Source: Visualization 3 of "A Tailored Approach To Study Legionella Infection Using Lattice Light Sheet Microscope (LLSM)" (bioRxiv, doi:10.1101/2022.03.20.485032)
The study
The authors build a lattice light sheet microscope and a workflow to film single RAW264.7 mouse macrophage-like cells embedded in collagen, with or without Legionella pneumophila, and measure cell shape and migration.

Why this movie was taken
It is the representative 3D animation of a naïve (uninfected) macrophage; visualization 4 is the infected counterpart. The cell expresses cytosolic mCherry. What is shown is not raw fluorescence but a computed surface: the image is thresholded, the largest connected object is kept, and its surface is meshed and smoothed. The pink is a rendering colour and does not report intensity. Collagen is not shown. Six panels show the same cell at the same time from the left, right, top, front, back and bottom. Frames are numbered 0 to 49: 50 volumes, roughly 30 s each, about 26 min in total. No clock or scale bar is printed.

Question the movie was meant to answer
What do the overall shape, surface and position of an uninfected macrophage in collagen look like over about 26 min, and do they change?

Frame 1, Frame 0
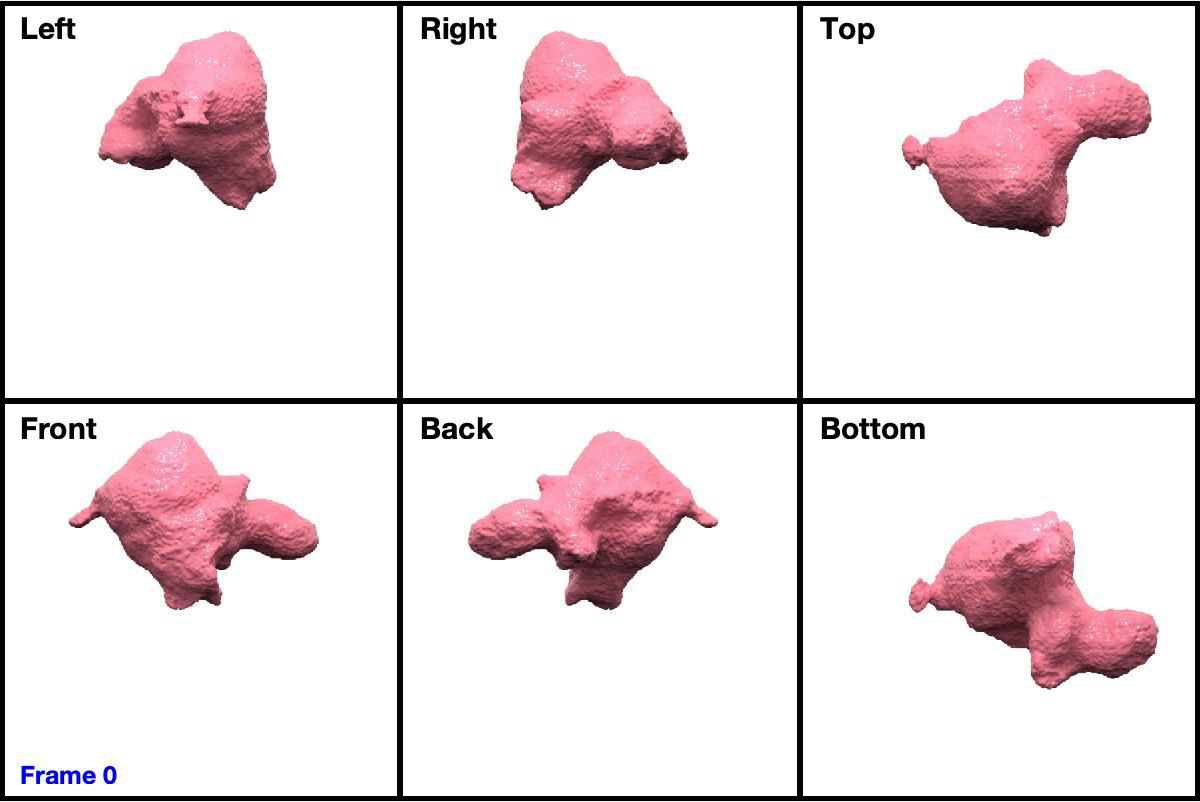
This is a single uninfected RAW264.7 macrophage held in a three-dimensional collagen gel, with cytosolic mCherry filling its volume so that the computed surface approximates the cell's outer boundary. A macrophage shapes that boundary with its actin cortex. In other work, Arp2/3-driven branched actin pushes out broad protrusions, while myosin II contracts the cortex, pulls in processes and squeezes cytoplasm forward, and macrophages in loose fibrous matrix often move with weak adhesion, fitting lobes through pores. The movie asks how much an unstimulated cell reshapes and moves over about 26 min, as the baseline for Legionella-infected cells.

The macrophage begins already polarised in form and not rounded up. Most of its volume sits in a domed body, which probably houses the nucleus. A thick, blunt lobe extends from one side through a narrower neck, the shape expected of a pseudopod full of cytoplasm, perhaps squeezed between fibres. On the opposite side the cell carries a thin process with a knobbed tip, possibly a retraction tail or a fibre attachment, and a short, ragged foot projects below. One time point cannot say which of these is advancing. Filopodia and thin ruffles may be missing, because thresholding and smoothing remove them.

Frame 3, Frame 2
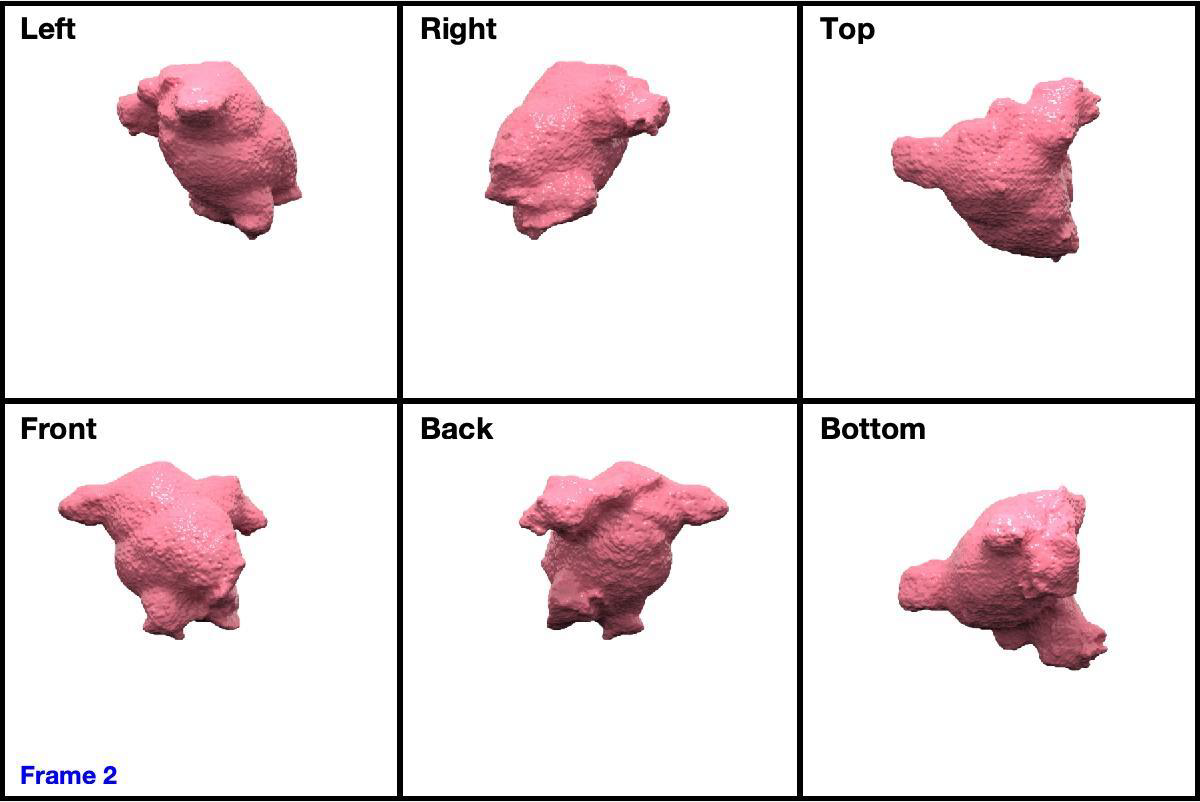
Within about a minute the macrophage redistributes its volume among its processes. The blunt lobe shortens over both intervals, becoming smaller and ragged, as expected if myosin II contracts its cortex and cytoplasm drains back into the body. The thin knobbed process opposite it thickens within the first 30 s into a stout arm, then stays thick and tapers outward. This weakens my suggestion that it was a retraction tail: it now looks like a protrusion being filled, by cytoplasmic flow, new branched actin, or both.

Meanwhile the dome sinks and the lower body fills out. The foot pushes downward mostly in the first interval, then broadens into several short projections, which may be probing gel pores or gripping fibres. The cell's bulk has therefore shifted downward, though this could be reshaping around fixed contacts and not yet migration. The stepwise shortening of the lobe favours true retraction, but thresholding could exaggerate changes in thin parts.

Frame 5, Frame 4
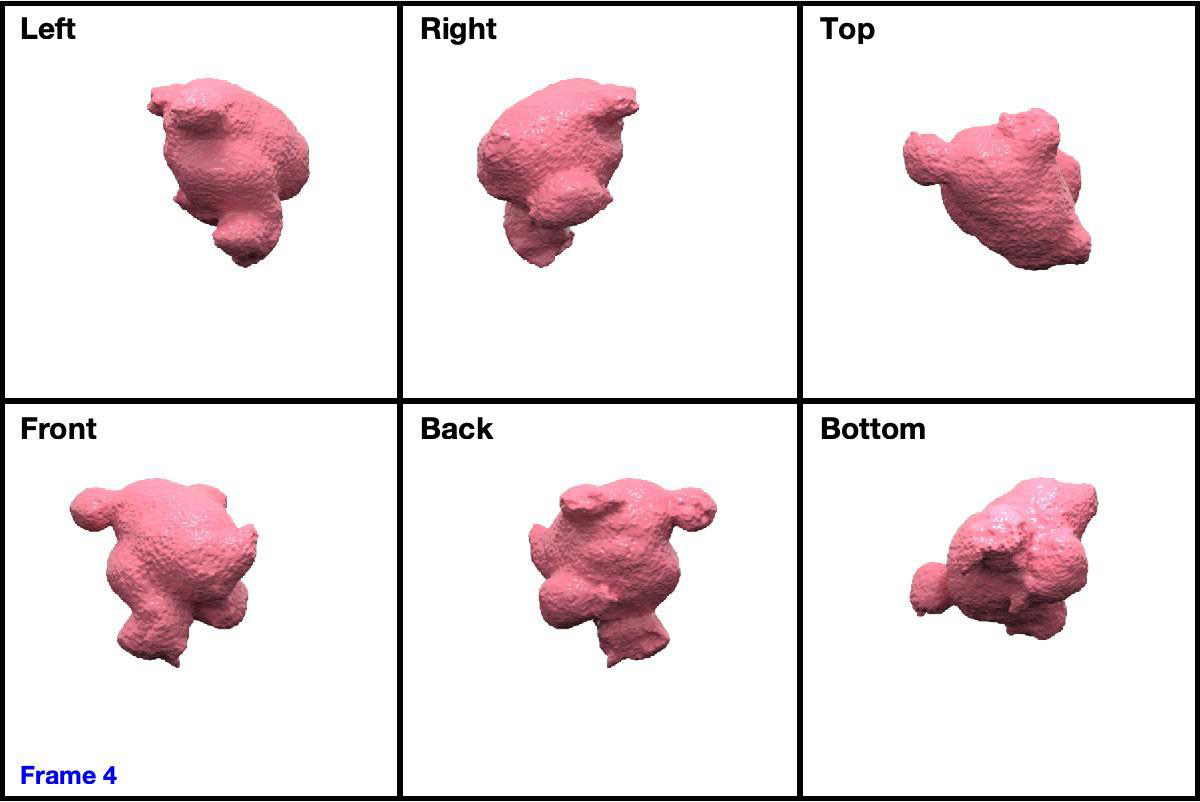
The macrophage keeps withdrawing its back side while it remodels its lower body into thicker lobes. The ragged upper lobe at the back shrinks through both intervals to a short stub, which supports true retraction, probably by myosin II contraction. Over the same minute the lower body separates into two distinct feet. They are ragged at first, then become swollen and smooth by the second interval, with one reaching farther down. Rounding within about 30 s suggests cytoplasm pushed in under cortical pressure, as in blebs or lobopods, although branched actin could also fill them.

The side arm first shortens, then ends in a round knob on a narrow neck, so my view that it was steadily filling no longer holds; it may be retracting or squeezed by a pore. The dome has also dropped, and the bulk has shifted away from the retracting lobe. The rear has moved more than the front has advanced, so this is so far mostly contraction and redistribution, not sustained migration.

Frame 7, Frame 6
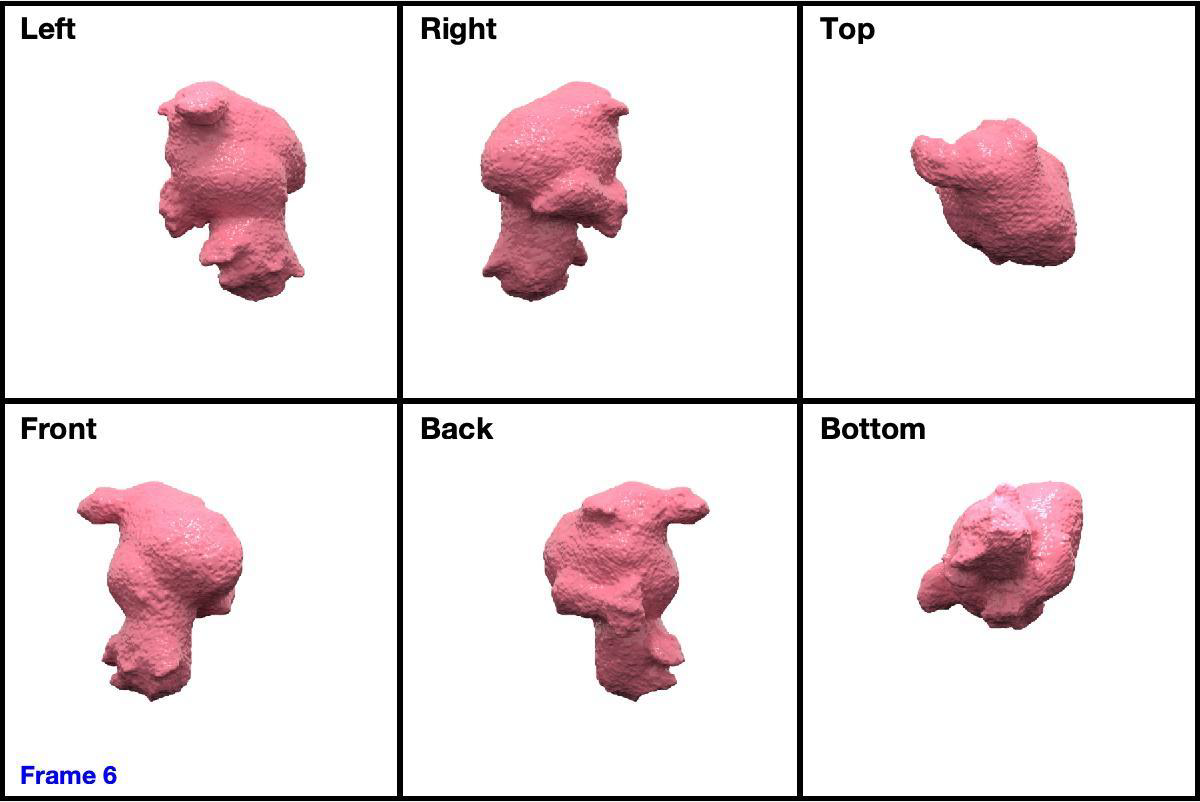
The macrophage now commits volume to one leading process: the longer foot extends over both intervals into a thick trunk, widening as it goes and ending in several short, ragged projections. Steady growth with a lobed tip fits branched-actin protrusion filled by cytoplasm from the body, and weakens my bleb-like reading of the swollen feet. The projections may be probing pores or gripping fibres. The second foot does not keep pace; it flattens into a ragged shelf, as if losing a competition for actin and volume. Other processes are absorbed too: the pointed corner on the front-facing side smooths away, and the upper back stub shrinks further.

The side arm drops to a short spike, then returns as a longer, bent process. This could be fast retraction and regrowth, but its knob may have been discarded when the narrow neck fell below threshold. The dome's top barely moves, so the cell is elongating downward without yet bringing its body along.

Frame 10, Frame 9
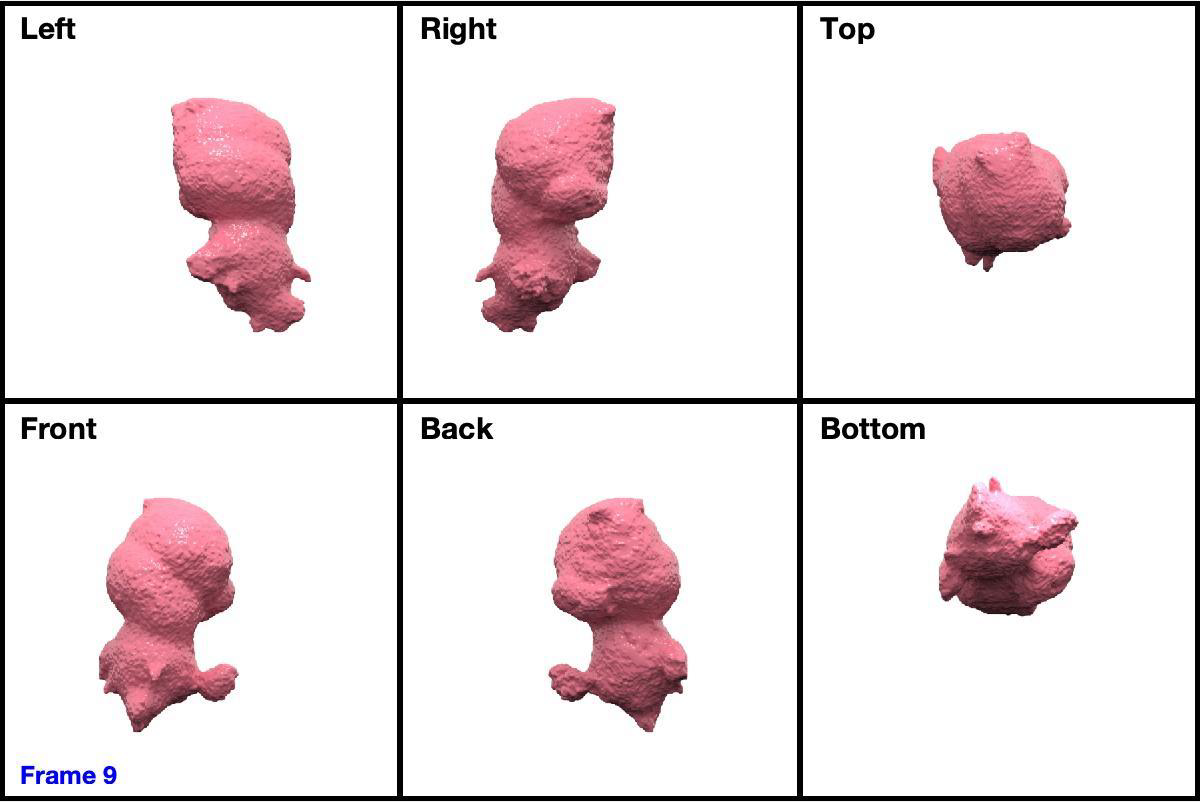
The macrophage now begins to bring its body along behind its leading process. The front advances in every interval, while the dome barely shifts at first and then drops in the last one, as expected if branched actin pushes the front and rear cortical contraction follows. The second foot shrinks from a ragged shelf to a small rounded lobe, supporting its absorption into the body.

The front also branches: within about a minute its blunt end becomes a pointed tip plus a side branch with a knobbed end, and both persist. The cell may be testing alternative pores or gripping fibres. A waist stays between body and front at nearly the same level, probably a pore constriction that the nucleus has yet to pass, though collagen is not shown.

The upper side arm vanishes, returns and vanishes again, so its earlier retraction and regrowth now look more like threshold dropout of a thin neck.

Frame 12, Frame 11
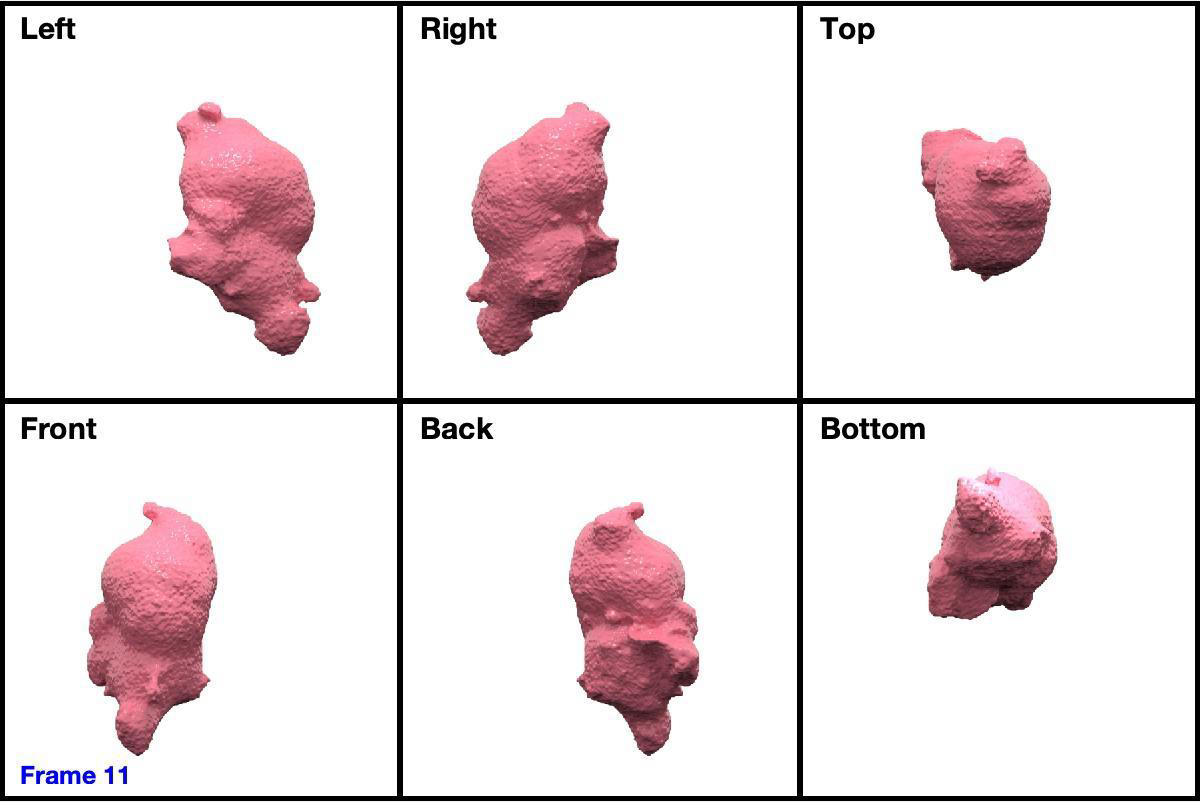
The macrophage now moves its bulk into the front, turning the earlier extension into movement of the cell body. The waist is still distinct at the first interval but largely fills in by the second, as the body bulges below its former level. The nucleus may have squeezed through a pore, or a contractile cortical ring may have relaxed. Such rapid widening weakens the case for a rigid collagen constriction.

The rear narrows at the same time: the squared dome first tapers to a peak, then leaves a short, knobbed tail as its shoulders sink. This fits myosin II-driven contraction pushing cytoplasm forward around a point that is still attached.

At the front, the knobbed side branch retracts to a small corner while the main tip advances and swells into a smooth lobe, so the cell favours one path. A new flap also flares from the back side near the old waist, becoming a curved ledge by the second interval. It is probably an actin-rich ruffle or a second exploratory protrusion.

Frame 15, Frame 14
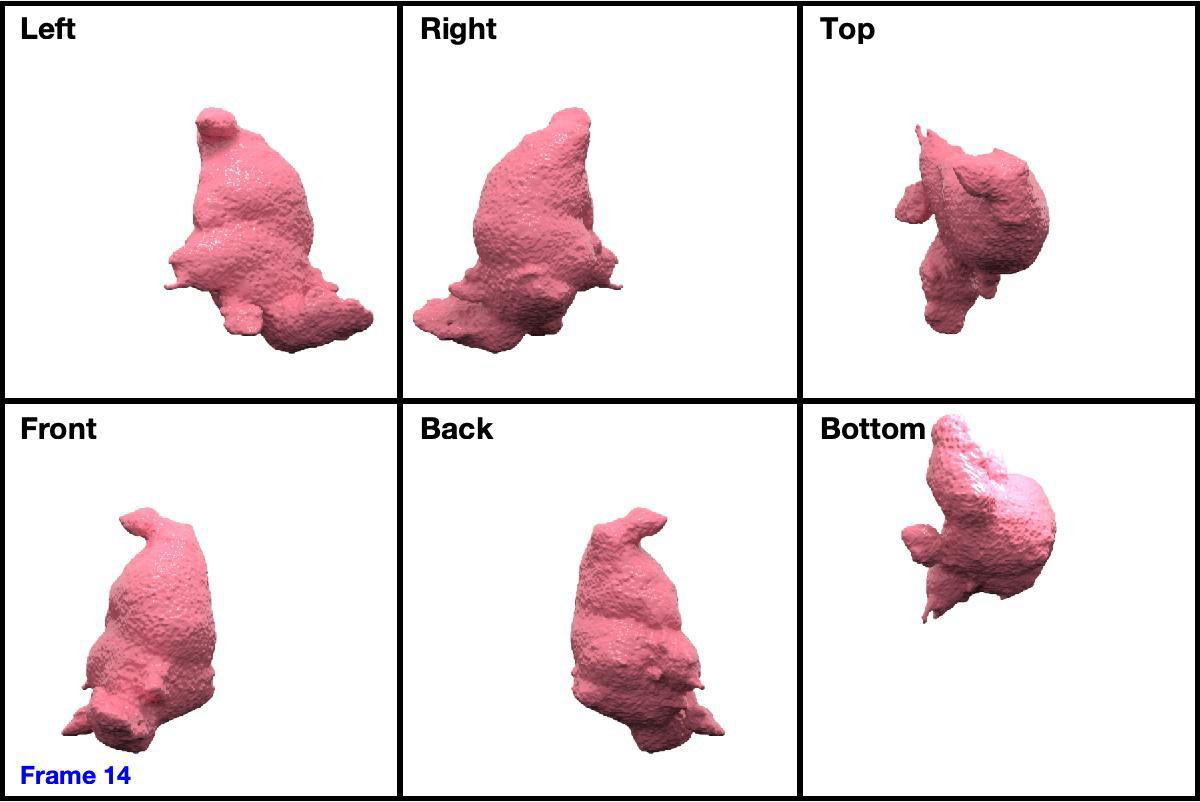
The macrophage now steers: its leading process stops advancing downward and swings toward the cell's front side. The tip first turns sideways within about 30 s, then lengthens over the next two intervals into a thick lobe, while the lowest point of the cell hardly moves. This probably reflects new branched actin assembling on one flank of the old front, with cytoplasm following; a collagen fibre blocking the original path could also deflect it.

The body broadens toward its base behind the turn, so bulk still flows frontward, although a crease marks the old waist. The rear tail does not simply retract: it swells into a long, bent rod in the first interval, then shortens but stays thicker than before. My picture of a passive, tethered tail was therefore too simple, since cytoplasm can flow back into it.

The back flap sharpens, forks and shrinks to a thread-tipped remnant, as if an unsuccessful ruffle were collapsing. A knobbed lobe appears on the left side in the last interval, so exploration continues.

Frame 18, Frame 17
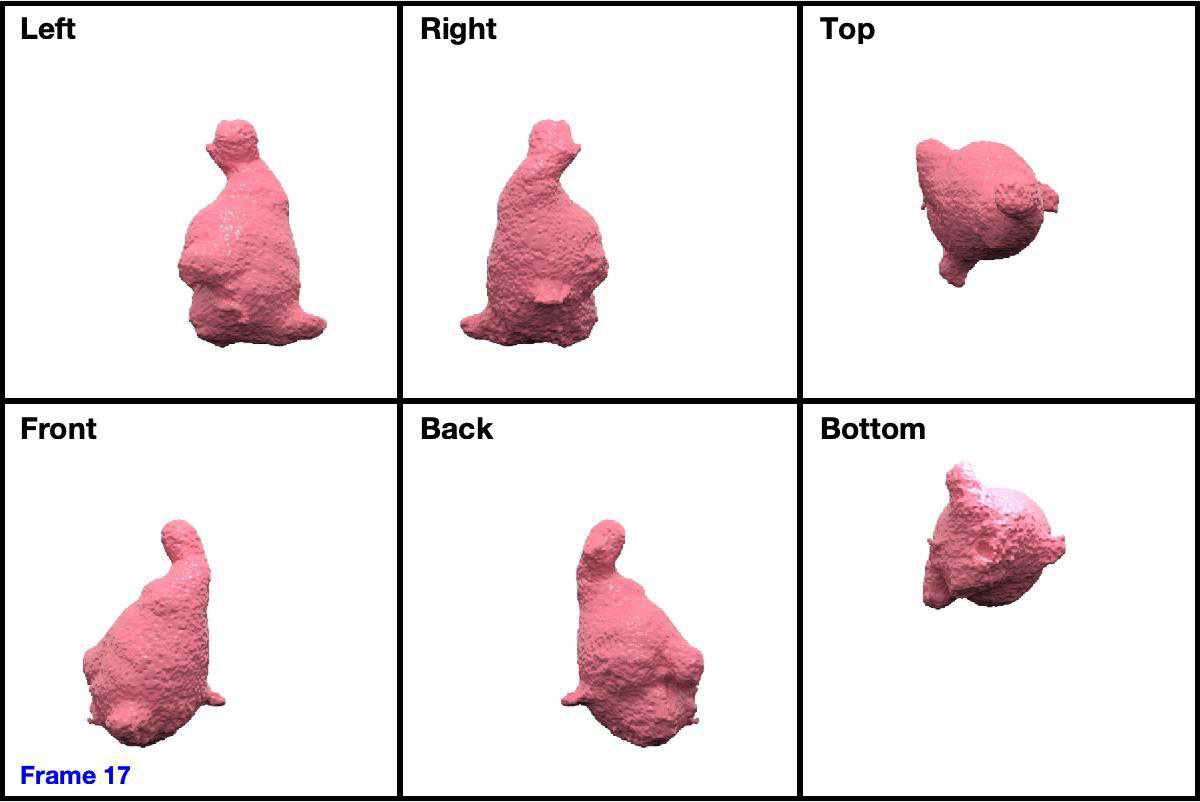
The macrophage abandons its turn and gathers cytoplasm into a compact lower body. The front-side lobe first thins and becomes ragged, stays long for another interval, then shortens sharply to a small pointed process within about 30 s. Branched actin there has probably disassembled while cortical myosin II drew the contents back. The steering I described was therefore exploratory and did not set a lasting new direction.

The back flap was not simply collapsing, as I suggested: it refills into a stout arm, rounds at its tip, then sinks into a broad bulge. The left lobe vanishes, returns as a thin forked process, and is gone again but for a nub, while a small shelf emerges on the right. The cell's whole outline also loses about a fifth of its area in the first volume, regains it in the second and loses it again in the third, so part of this coming and going may be a change in threshold and not in the cell.

At the rear, the tail shortens to a ragged tip, then returns as a thick column that ends in a knob as the shoulders narrow and the waist crease smooths away. The same caution applies to its apparent refilling. The bulk sinks slightly and the lowest point barely advances, so the cell is consolidating its body, perhaps before choosing another direction.

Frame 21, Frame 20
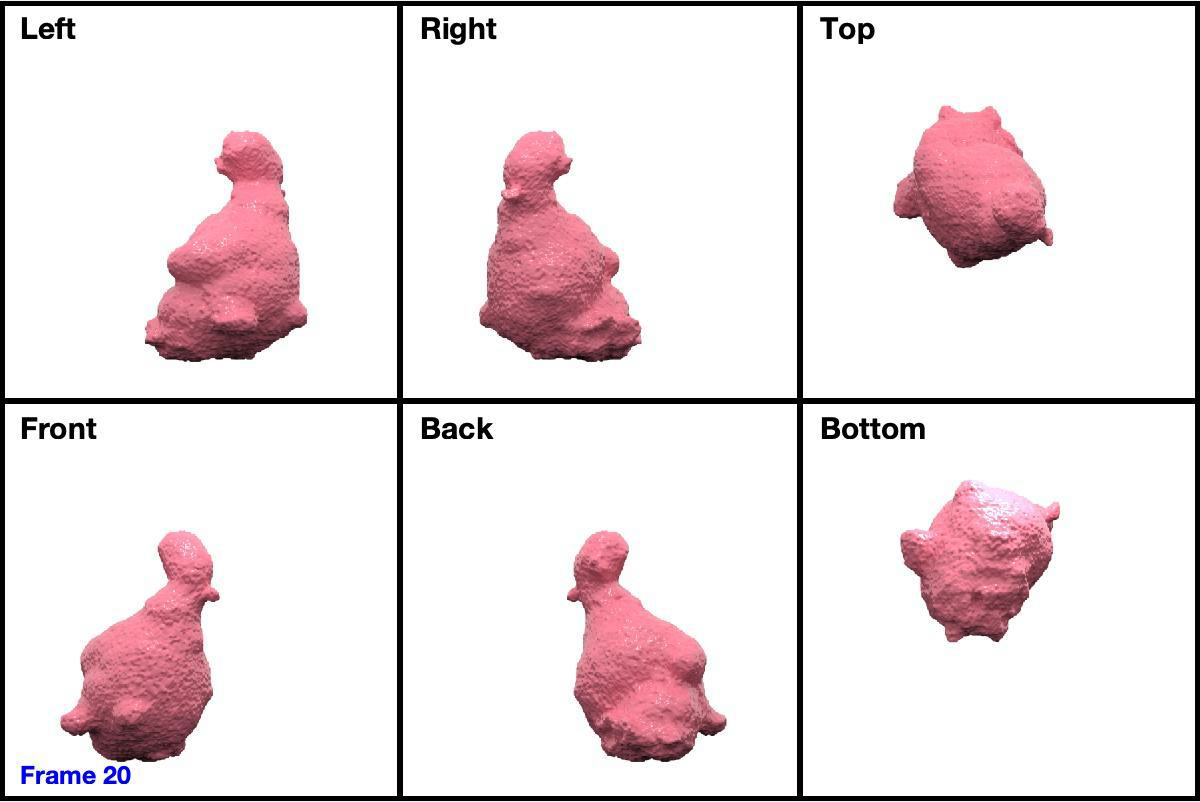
The macrophage re-polarises at its base, replacing its failed frontward turn with a broad protrusion toward its back side. The lower back flank flares into a ragged shelf by the second interval, then reaches farther and splits into two short projections, while the old front-side process shrinks to a nub. A wide, ragged front suggests branched actin assembling along an extended edge and cytoplasm filling in behind it.

Before this shelf dominates, a left-side arm appears within about 30 s where a forked process had already come and gone. It starts narrow-necked with a flattened end, becomes a smooth finger, and shortens to a stub. Stepwise shortening favours retraction, probably by cortical contraction. Its sudden appearance is less certain, because a process that keeps returning to one spot may have stayed there as a thin neck near the threshold.

The right shelf is also absorbed. The rear column rounds into a knob on a distinct neck and gains a small spur, so cytoplasm remains there. Top and base both sink slightly, indicating modest net displacement alongside vigorous reshaping.

